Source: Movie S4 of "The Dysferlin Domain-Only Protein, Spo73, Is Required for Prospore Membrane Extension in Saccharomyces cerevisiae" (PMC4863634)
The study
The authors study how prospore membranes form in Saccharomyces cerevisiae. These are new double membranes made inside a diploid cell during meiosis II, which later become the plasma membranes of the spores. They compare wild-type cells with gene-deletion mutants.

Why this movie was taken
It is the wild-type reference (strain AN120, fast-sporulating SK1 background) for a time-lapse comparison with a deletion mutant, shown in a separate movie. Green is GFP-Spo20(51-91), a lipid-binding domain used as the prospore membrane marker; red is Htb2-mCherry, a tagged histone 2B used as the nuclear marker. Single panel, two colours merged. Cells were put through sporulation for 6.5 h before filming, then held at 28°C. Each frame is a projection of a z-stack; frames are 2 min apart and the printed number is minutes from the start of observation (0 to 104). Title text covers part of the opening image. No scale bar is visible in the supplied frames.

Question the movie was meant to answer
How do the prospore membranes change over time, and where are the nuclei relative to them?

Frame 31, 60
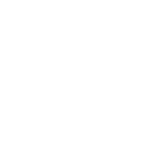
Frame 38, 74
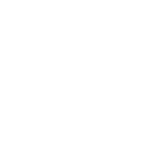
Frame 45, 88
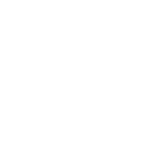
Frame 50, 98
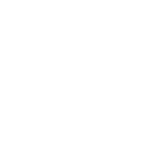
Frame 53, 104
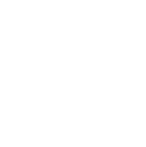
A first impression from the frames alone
Paired membranes switch from a long-lived elongated form to spheres within a few minutes. Seen: the pair keeps an elongated outline with a shared bar for about 40 min through clock 94. It is changed by clock 98, and by clock 100 two rounded lobes are visible. Both members change within the same few frames. Inference: a switch-like trigger acts on both membranes together, such as rim-coat removal and closure, a fall in membrane tension or a change in the mother cytoplasm. Such speed suggests mechanical relaxation of existing membrane and not continued growth. A roll of the pair could contribute.

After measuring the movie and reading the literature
Spore membranes turn quickly from tubes to spheres
In this wild-type yeast cell two paired, elongated spore-forming membranes keep their shape for about 40 minutes and then become spheres within about four to six minutes, a fast final step that the source paper already describes.

Yeast spores are born inside double membranes that grow as cups, lengthen into tubes around the dividing nuclei and finally close. The first reader noticed that the right-hand pair in this wild-type cell stays elongated and then becomes two spheres within minutes.

What could not be tested comes first. Nothing in these projections marks the rim, closure, depth or tension, so the proposed causes remain untested.

The shape change is real. From clock 58 to 94 the pair has a steady elongated outline with a shared bright bar. Most repeat fits at 96 are elongated, near 2 (9 of 12). At 98 the upper member is round in all six fits while the lower is still 1.54-1.83; the lower is unsettled at 100 and round at 102. The paired nuclei move apart at the same step. Only two of three visible membranes do this: the left one already looks nearly round.

A roll of two spheres is an unlikely full explanation. Their overlap would cross the long axis of the joint outline, but the bar runs along it. Some regrouping does occur. Green signal also rises, for a reason I could not identify.

The step appears in both wild-type cells on film. In Movie S1 the left pair is elongated at clock 86 and spherical at 88. Counting both cells, about five of seven visible membranes round within two to six minutes, one takes about eight, and one was near-round beforehand. The three mutant cells form no mature tubes and lack the full step, but two of four small membranes in the spo71 cell pass from oval to round in projection, so mild rounding is not specific.

The interpretation holds in part. Closure at the end of meiosis is the natural setting. 'Together' must be narrowed to 'within a few minutes', and a cell-wide trigger is not shown. Simple ellipsoids suggest that area rises, against pure relaxation, but unknown depth makes this undecidable.

None of this is a new biological event. The source paper says membranes 'finally closed and quickly attained their spherical shapes', ties rounding to closure and pictures it. A later review links rounding to closure and to meiotic-exit control, and mutants in those pathways round late. What remains is a rough timing from two cells. Movie and figure clocks also disagree by several minutes.

Verdict: a true observation of a stage already described; low interest.

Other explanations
(1) Pure roll of two existing spheres: about 0.04 as the whole story. Two spheres overlapping in projection would put the bright overlap across the long axis of their joint outline; here the bar runs along it (0 to -8 degrees, 10 of 10 rows, 9 distinct frames). Most fits at 96 are elongated (9 of 12), but 3 of 12 are not. S1 shows the shape change independently. Regrouping does accompany the step (left nucleus to upper-right nucleus about 80, 68, 62 px). (2) Relaxation without growth: untested. Ellipsoids at 96 and 102 suggest area 12.4 to 17.0 and 11.2 to 14.1 um2 and volume 3.7 to 6.6 and 3.1 to 5.0 um3, which speaks against constant area, but depth is unknown; pixel size (about 0.064 um) is estimated from Fig. 2B. (3) Fall in membrane tension or change in mother cytoplasm: untestable here. (4) Mild rounding unrelated to closure of mature tubes: the spo71 ovals (2 of 4) show that a small oval-to-round change in projection is not specific. (5) Splice, saturation, display: not the cause of the shapes; the green rise is unexplained.

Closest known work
Nearest: PMC4863634 (source, opened): same step, strain and marker, called quick and tied to closure. What is left as new is only a rough timing (2-6 min) and small offsets in two cells. PMC10890087 (review, opened): rounding correlates with closure; leading-edge complex removal is the last known event before rounding and closing; AMA1 and SPS1/CDC15 pathways set the timing; no frame-level timing in the passages read. PMC7828665 (opened): tubes, then 'rounding up and closing'; ama1, cdc15, spo77, sps1 mutants round late; no kinetics of the step in the passages read. PMC12967522 (opened): Dot, Horseshoe, Tubular, Sphere stages with measured roundness and a 5-min time-lapse; no switch analysis in the passages read. PMC8372973 (opened): lipid markers before and after closure. Primary papers on Ama1, Sps1 and SpoMBe seen only as citations, not opened.

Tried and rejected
Whole-pair axis ratio after 96 (segmentation merges all membranes). Ellipse fits before 96 in S4 and before about 82 in S1 (lock onto bar or joint outline); S1 upper-right fits are noisy (2.03, 1.37, 1.61 at 82-86). First S1 script failed on greyscale frames. Frame-to-frame change as mutant control: not specific, since mutants also show large values from movement and brightness changes. Absolute mutant control ('no rounding at all'): withdrawn after the spo71 ovals. Constant-area test: undecidable without depth.

